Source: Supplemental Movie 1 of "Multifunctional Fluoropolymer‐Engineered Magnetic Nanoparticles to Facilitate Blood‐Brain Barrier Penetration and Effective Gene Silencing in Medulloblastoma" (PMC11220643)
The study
The authors coat iron oxide nanoparticles of about 3 nm with polymers and test them as carriers of short interfering RNA (siRNA) for the brain cancer medulloblastoma. They compare two fluorinated versions (FNP1 and FNP2, with the polymer blocks in opposite order) and one without fluorine (NFNP).

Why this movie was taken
It is one of three live movies, one per nanoparticle; this one is FNP1. Cultured adherent cells were given FNP1 complexed to siRNA labelled with Alexa Fluor 647. Red is the labelled siRNA, not the nanoparticle itself; the grey image appears to be transmitted light showing the cells. The cell line is not stated for this movie: the methods name HCM3 (called microglia) and hCMEC/D3 (brain endothelium) for time-lapse imaging, and HCM3 is more likely. Single panel. The methods give one image every 30 min over 15 h on an Operetta imaging system, with imaging after 4 or 24 h of transfection; which applies here is unclear. No clock or scale bar is visible in the frames supplied.

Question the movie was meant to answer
Where is the labelled siRNA relative to the cells, and does its amount or distribution change over time?

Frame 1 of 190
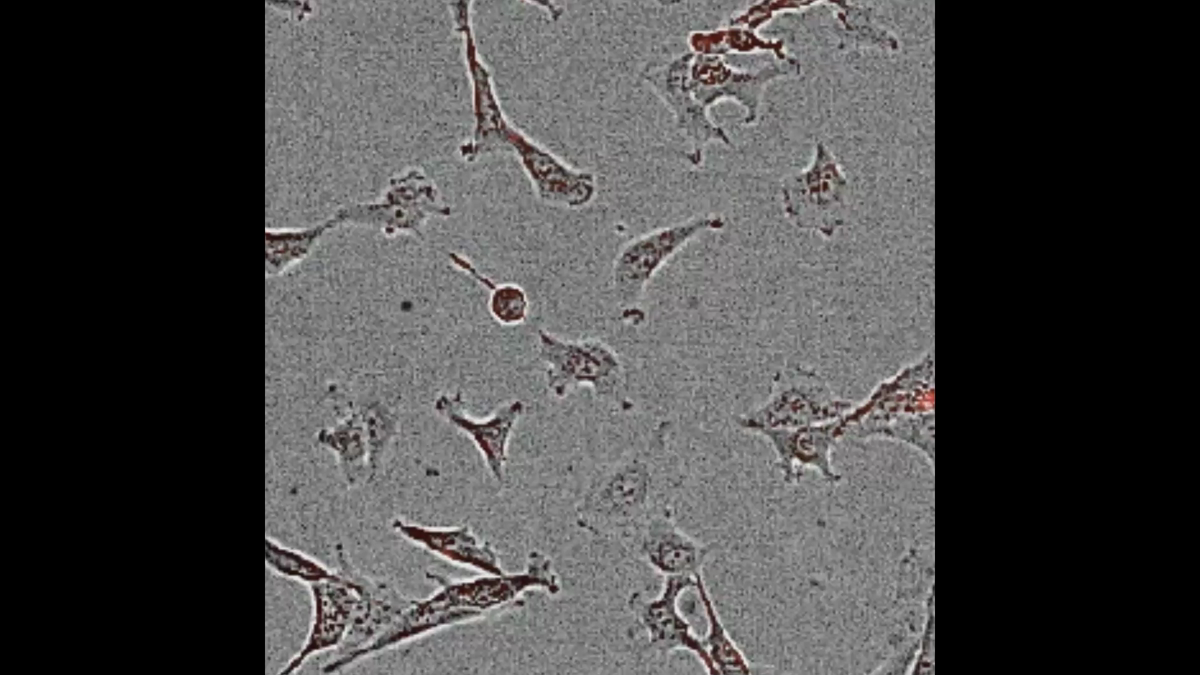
These are sparsely seeded adherent cells, probably the HCM3 microglial line, being used to test whether a polymer-coated iron oxide particle can deliver siRNA. In other polymer carriers, positively charged polymer holds the RNA and sticks to the cell surface, and the cell engulfs the complex into endosomes. Most of that cargo goes on to lysosomes, while the little that escapes into the cytosol can load the RNA-silencing machinery. Alexa Fluor 647 follows only the siRNA's label, so it can show cell association and accumulation, but not escape, intact RNA or gene silencing.

The cells are mostly attached and look viable: some are thinly spread, while others are spindle-shaped or triangular with processes gripping the substrate, as motile cells do. One has rounded up but keeps a thin process, so it may be entering division, retracting or detaching.

Labelled siRNA is mostly weak and cell-associated, with little between cells. One cell in the cluster at the field's edge holds a much brighter patch near its middle, possibly pooled endosomes, so loading already looks uneven. The fainter signal follows the dark, thick cell bodies and processes so closely that some may be overlay or background rather than siRNA, and one plane cannot separate surface-bound from internalised cargo.

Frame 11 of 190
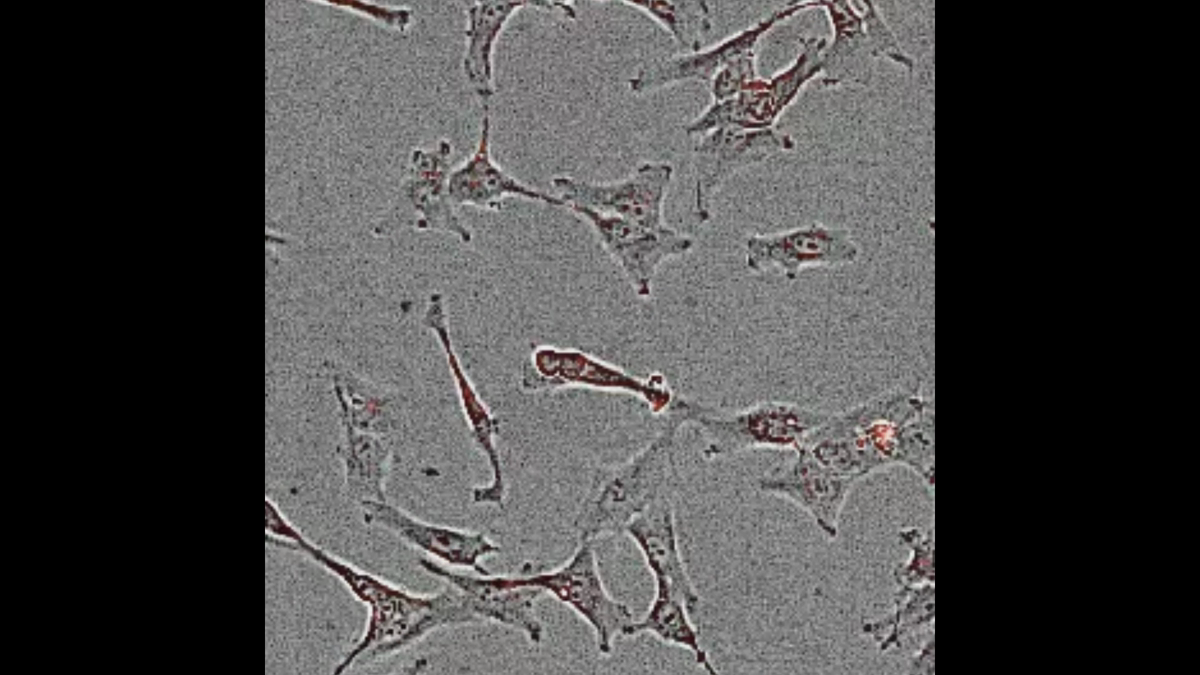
The cells are crawling and remodelling quickly, as microglia-like cells do, so they remain mechanically active while carrying the complexes. Specks on the substrate stay put while nearly every cell shifts or changes shape, which rules out stage drift. The triangular cell probably became the long spindle near it, presumably by actin-driven extension and myosin-driven retraction. The rounded cell is gone from its place. It probably re-spread or moved, since no clear daughter pair or remnant marks division or death, but the jump is too large to trace it securely.

The strongest siRNA patch now lies further into the edge cluster as a clump with smaller spots, consistent with vesicles carried along by the moving cell. A pale, thin cell has gained a faint spot, perhaps new uptake or pooling of dim endosomes. Elsewhere, the diffuse signal fades where cells flatten and stays strong in thick, narrow ones, which strengthens the suspicion that much of it reflects thickness or overlay. Overall loading has not clearly risen.

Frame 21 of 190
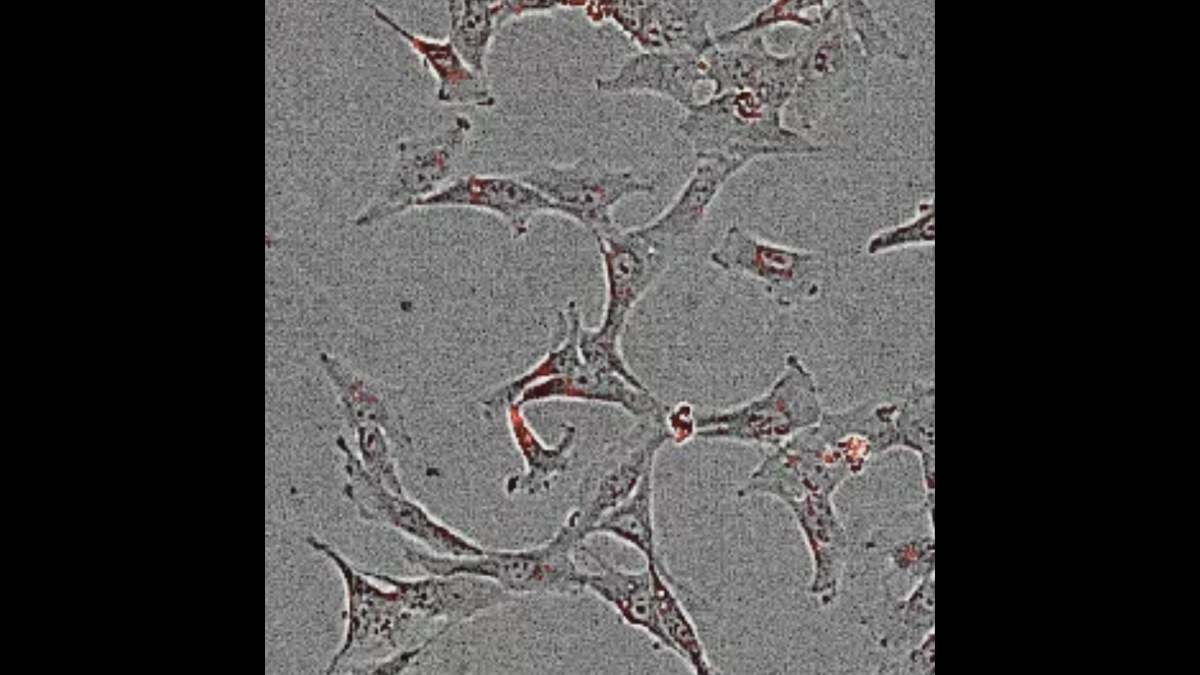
The cells are spreading, bending and making more contacts while keeping their siRNA cargo, so its map is being redrawn by cell movement as well as any uptake. Near the centre, the thick club-shaped cell and the long spindle have given way to flatter, touching cells and a hooked cell with a broad, thin end, probably a protrusion pulling on new adhesions. The jump is too large to match them one to one.

Labelled siRNA now sits in discrete spots in more cells, some beside the nucleus, as expected if endosomes are gathering there. The edge cluster keeps its bright clump with satellite spots, so that cargo is persistent. The hooked cell's narrow body outshines similarly dark, thick regions, so thickness alone may not explain it. A modest gain in uptake is plausible, but pooling of existing vesicles would look similar.

A compact, refractile body carrying signal remains near where the club-shaped cell ended, possibly a rounded cell or shed fragment; the frames do not establish death.

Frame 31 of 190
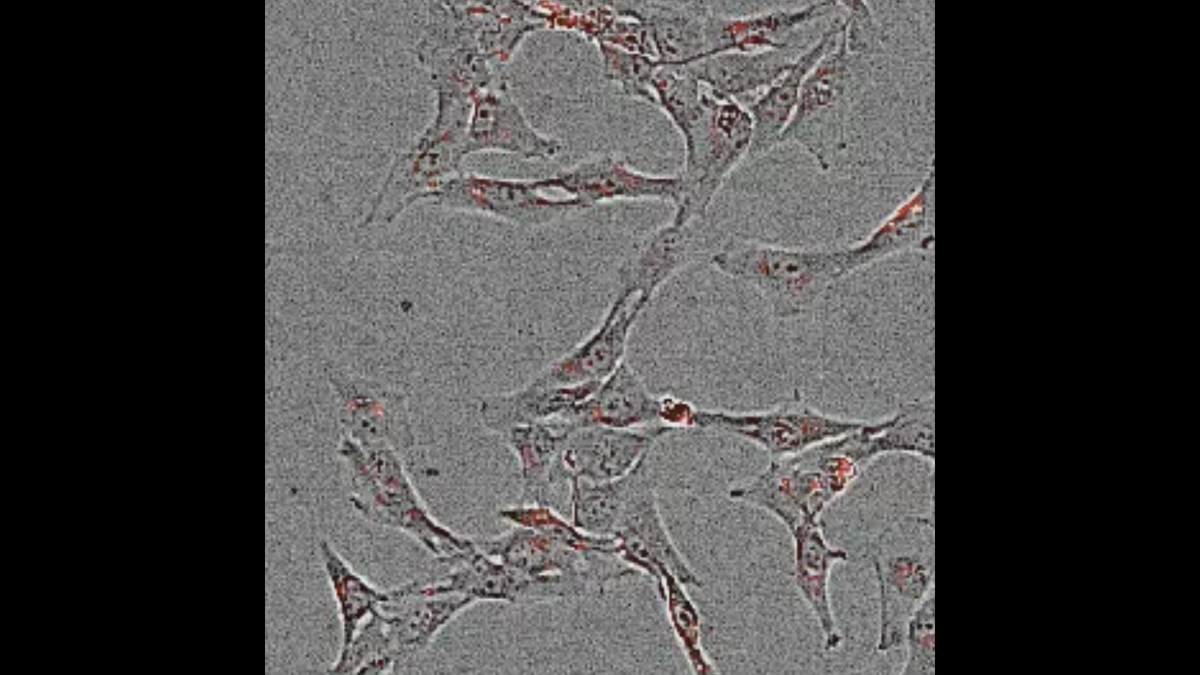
The cells are migrating into a more connected network while keeping their siRNA in compartments. Flat cells have filled much of the gap between the central and lower groups, and the isolated cell at the right has stretched until it touches its neighbour, presumably by actin-driven protrusion and new adhesion.

The hooked cell is no longer recognisable. A flatter cell with only a faint, diffuse patch occupies its place, while a slim, strongly labelled spindle has appeared lower down. If the flat cell is the same one, spreading has thinned its signal, which weakens my earlier case against thickness; if it crawled to become the spindle, it kept its cargo.

Spots beside nuclei are now clearer in many cells, especially the upper group, suggesting endosomal accumulation with perhaps some further uptake. The edge cluster's clump persists, so that cargo is not being quickly dispersed. The compact refractile body also remains strongly labelled and hardly moves, more like a stalled rounded cell or cell remnant than a crawling cell.

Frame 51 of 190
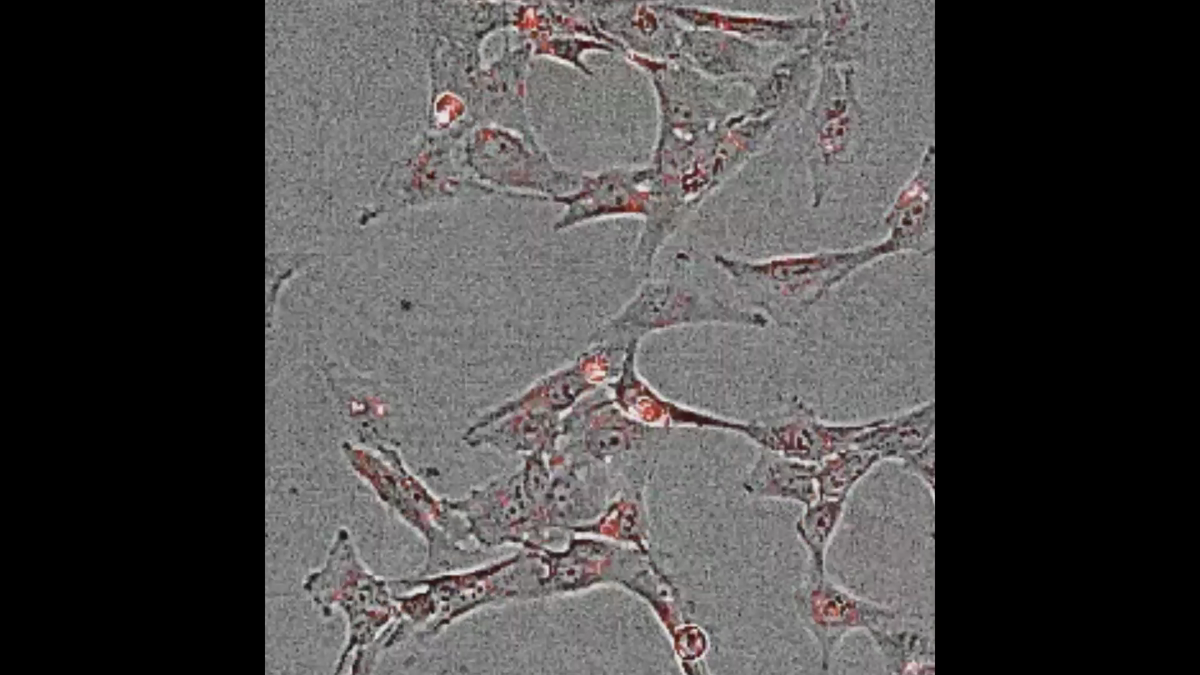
The cells gain labelled siRNA over this interval, the first clear rise. Label rises in evenly toned, spread parts of cells as well as in round ones, and covers about 5% of that spread area against about 2% before. Rounding cannot produce signal there, so net uptake is the likeliest cause, though pooling of dim endosomes or display scaling could add to it. Individual flat central cells still show only small perinuclear spots, so loading stays uneven.

Several cells also round up, and some spread again. The strongly labelled cell in the lower right group became a refractile sphere, then gave way to flatter, dimmer cells. At the lower left, two touching compact bodies were likewise replaced by spread cells. Both could be mitotic rounding and respreading, but no cleavage is resolved, so transient retraction remains possible.

New labelled round bodies lie in the upper left group and on the lower spindle; another, beside the central cells, has persisted. The original compact body now sits within or on a dark, tapered cell. It may be respreading or, less likely, a fragment being engulfed.

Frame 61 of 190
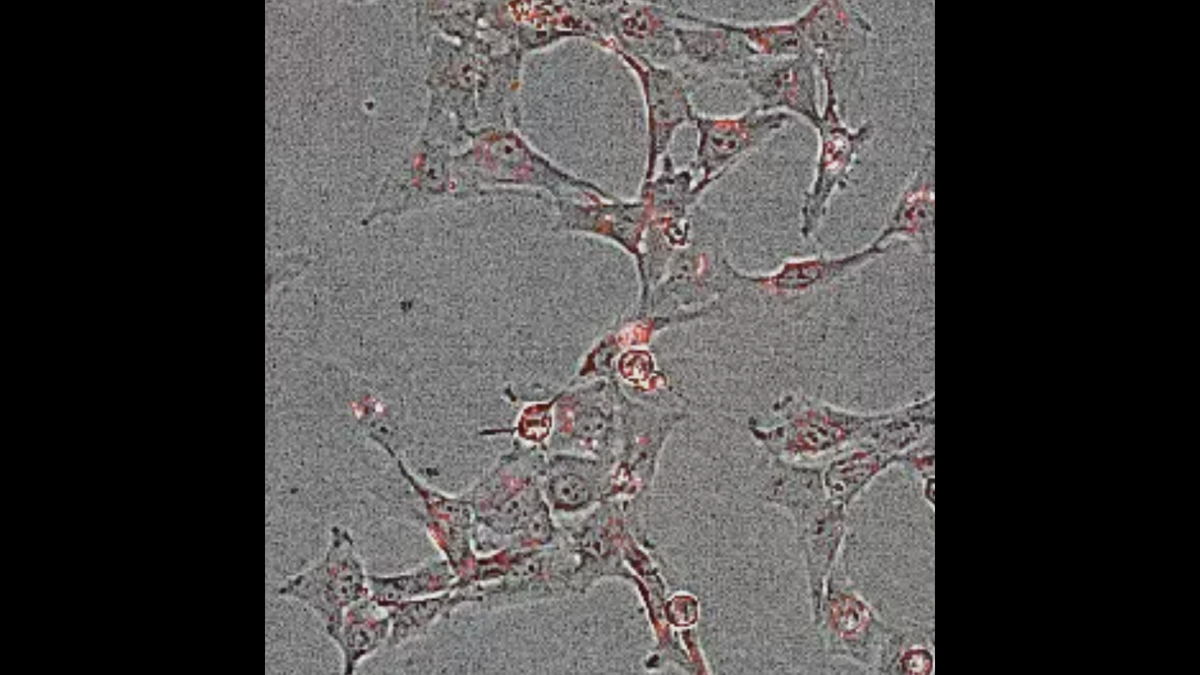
A fresh wave of rounding and retraction is redrawing the network. If images are 30 minutes apart and each is held over several movie frames, this may be one step. Beside the central cells, a sphere with short, stiff processes has appeared where a long cell lay; these are probably retraction fibres. The dark bar across it could be a metaphase plate, the best hint of mitosis so far, but the chromosomes are unlabelled.

The dark, tapered bridge to the right-hand group has withdrawn. A cell-sized sphere with a small satellite now lies near its former base; if it is the old compact body, that weakens my engulfed-fragment idea. The lower-spindle sphere stays round, while the upper-left one has given way to dim, flat cells, through respreading or detachment.

Labelled siRNA stays concentrated in spheres and perinuclear spots, and one broad, flat cell shows little around its clear nucleus. Cargo remains unevenly shared, with no clear rise in uptake.

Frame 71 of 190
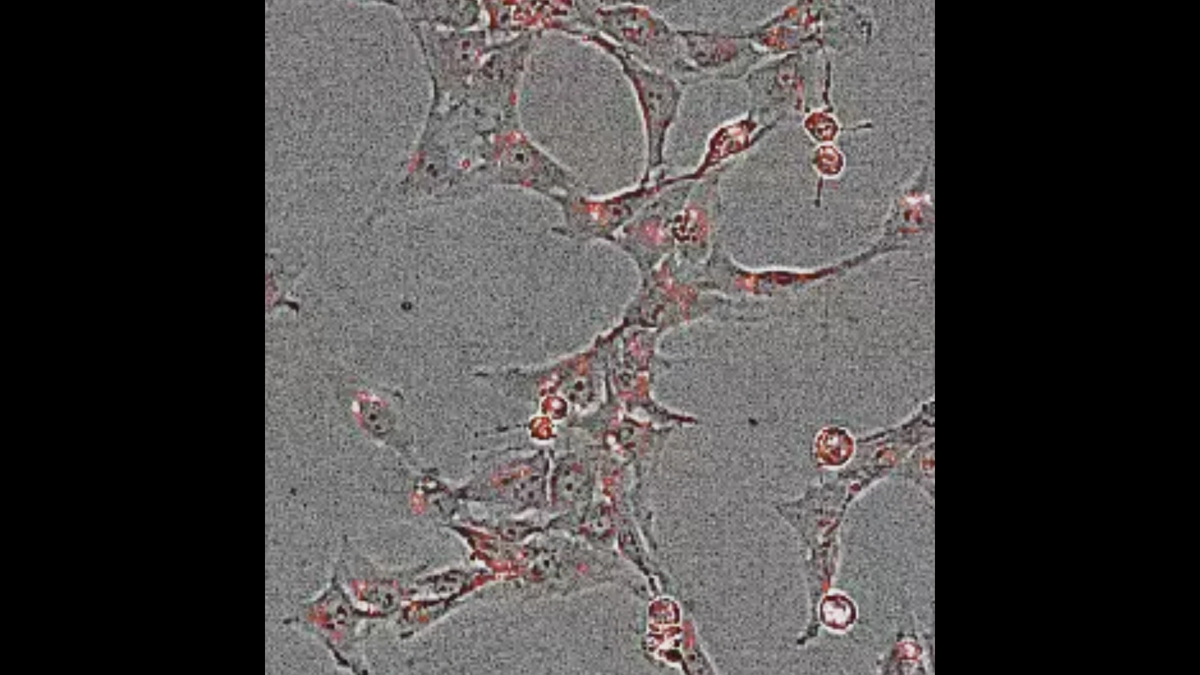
The cells are dividing while carrying siRNA. Beside the central cells, the sphere with stiff processes has been replaced by two smaller touching spheres, with thin fibres still trailing outward, which strongly supports cleavage and my metaphase-plate reading. A similar pair, also with retraction fibres, has replaced the labelled elongated cell in the upper right group. The lower-spindle sphere also appears doubled, though less cleanly.

Both members of each clear pair carry signal, nearly equal in the upper right pair and about 1.3 to 1 in the central one. Cytokinesis probably shares existing endosomes, diluting cargo per cell. Yet the upper right pair together shows more than twice its precursor's signal, so roundness is probably exaggerating it and these ratios are not doses. Two large spheres in the right-hand group may be entering mitosis.

The sphere with a satellite has gone, through respreading or detachment. The isolated cell at the left has spread, keeping its siRNA beside a clear nucleus. Label also covers more of the spread cell area, about 10% against 7%, so uptake probably continues alongside division. Retention and division argue against widespread acute toxicity.

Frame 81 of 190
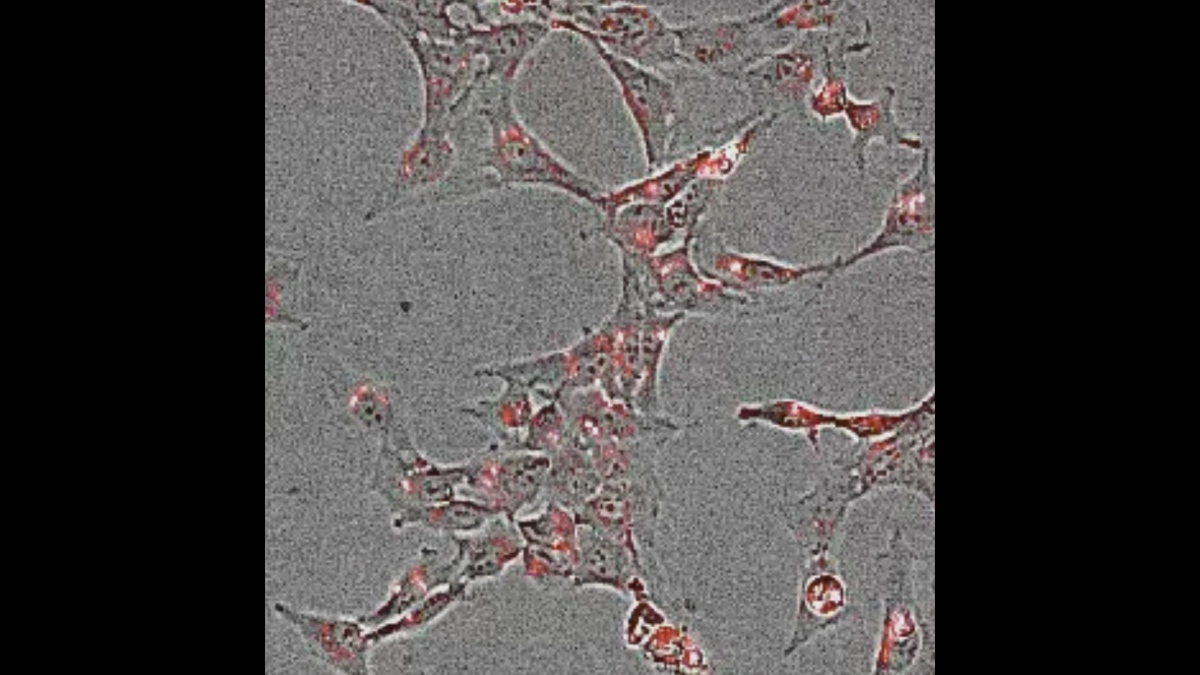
The dividing cells are finishing mitosis and reattaching, with labelled siRNA still aboard. In the upper right pair, the two spheres have become tapered bodies joined by a narrow neck, as expected for daughters pulling apart while still linked by a midbody bridge. Both carry strong signal, so both probably inherited cargo. The central pair has given way to a compact labelled cell beside flatter ones, and the lower-spindle pair is now irregular and elongating, which fits respreading less certainly.

In the right-hand group, one sphere has been replaced by a dark spindle with two labelled swellings, either two daughters in line or one stretched cell. The other stays round, so its division remains unproven.

Labelled siRNA keeps rising. Perinuclear spots are sharper in the packed central cells, and label covers about 12% of the spread, evenly toned cell area against 10% before. Crowding of vesicles may sharpen the spots, but a gain in flat regions points to further uptake. A nearby cluster of dark granules has lost most of the signal around it, so those granules are probably not the siRNA-bearing compartments.

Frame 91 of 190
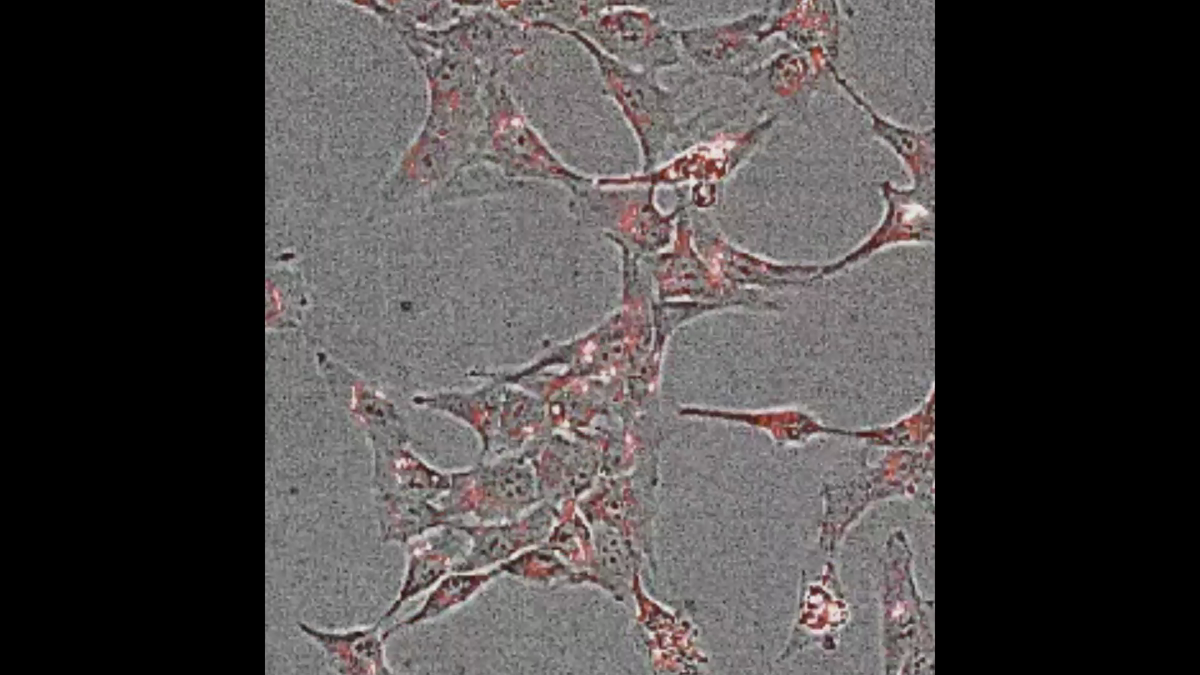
Some cells are now blebbing, and apoptosis is a serious possibility. In the right-hand group, the smooth labelled sphere I thought might divide has become a knobbly body with a small satellite. The irregular pair on the lower spindle is now a mulberry-like mass, and the bright cell above the central group has become beaded. Actomyosin contraction probably drives the blebs; brief blebbing at mitotic exit remains possible until these cells respread or fragment. This weakens my division reading for the lower-spindle pair and my reassurance about toxicity, though without an untreated control the cause is unknown.

The dark ball beside the beaded cell is probably the granule cluster already seen among these cells, now lying against it, rather than a piece the cell has shed.

Elsewhere, cells look healthy. The upper right pair has given way to spread, tapered cells linked by a long thread, as expected of separating daughters. The right-hand spindle has extended a long process.

Labelled siRNA stays in the blebbing bodies, where compactness exaggerates it, and in perinuclear spots of flat cells, without a clear rise over this interval.

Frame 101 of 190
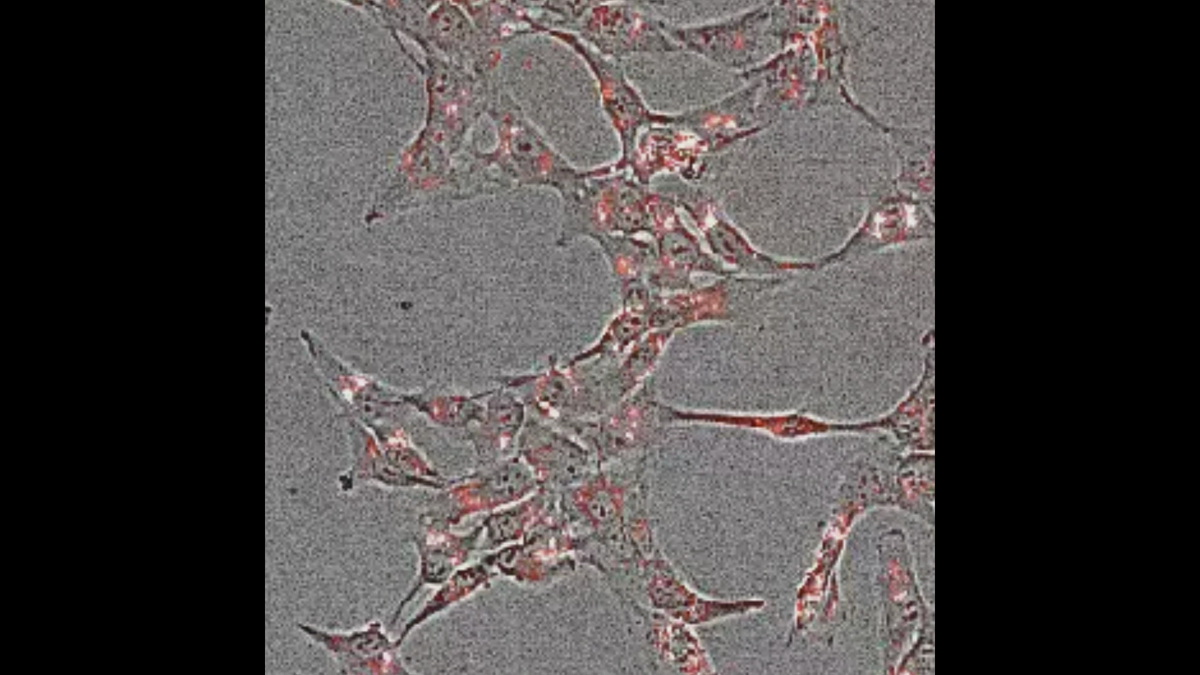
One of the three blebbing bodies has spread and a second has partly done so, which fits the end of mitosis better than apoptosis for those cells. The knobbly right-hand body is now two slender, parallel bodies reaching back toward their neighbours, though still granular. On the lower spindle, a cell with a long, pointed process has appeared, but a beaded, labelled body with dark granules still sits beside it. These may be daughter pairs re-forming adhesions as cortical contraction relaxes, but no cleavage was seen and the remaining body could be dying. The bright cell above the central group stays compact and beaded, with the dark granule cluster at its edge, so its fate is also open.

Labelled siRNA stays with the respreading cells. In flat cells, bright spots border or ring clear nuclei more distinctly, as expected if endosomes or lysosomes gather there, and label covers about 17% of the spread, evenly toned cell area against 13% before. Sharper focus could exaggerate this, but it favours some new uptake as well as redistribution. The once isolated cell at the left has joined the network, sending one process outward and another to its neighbours.

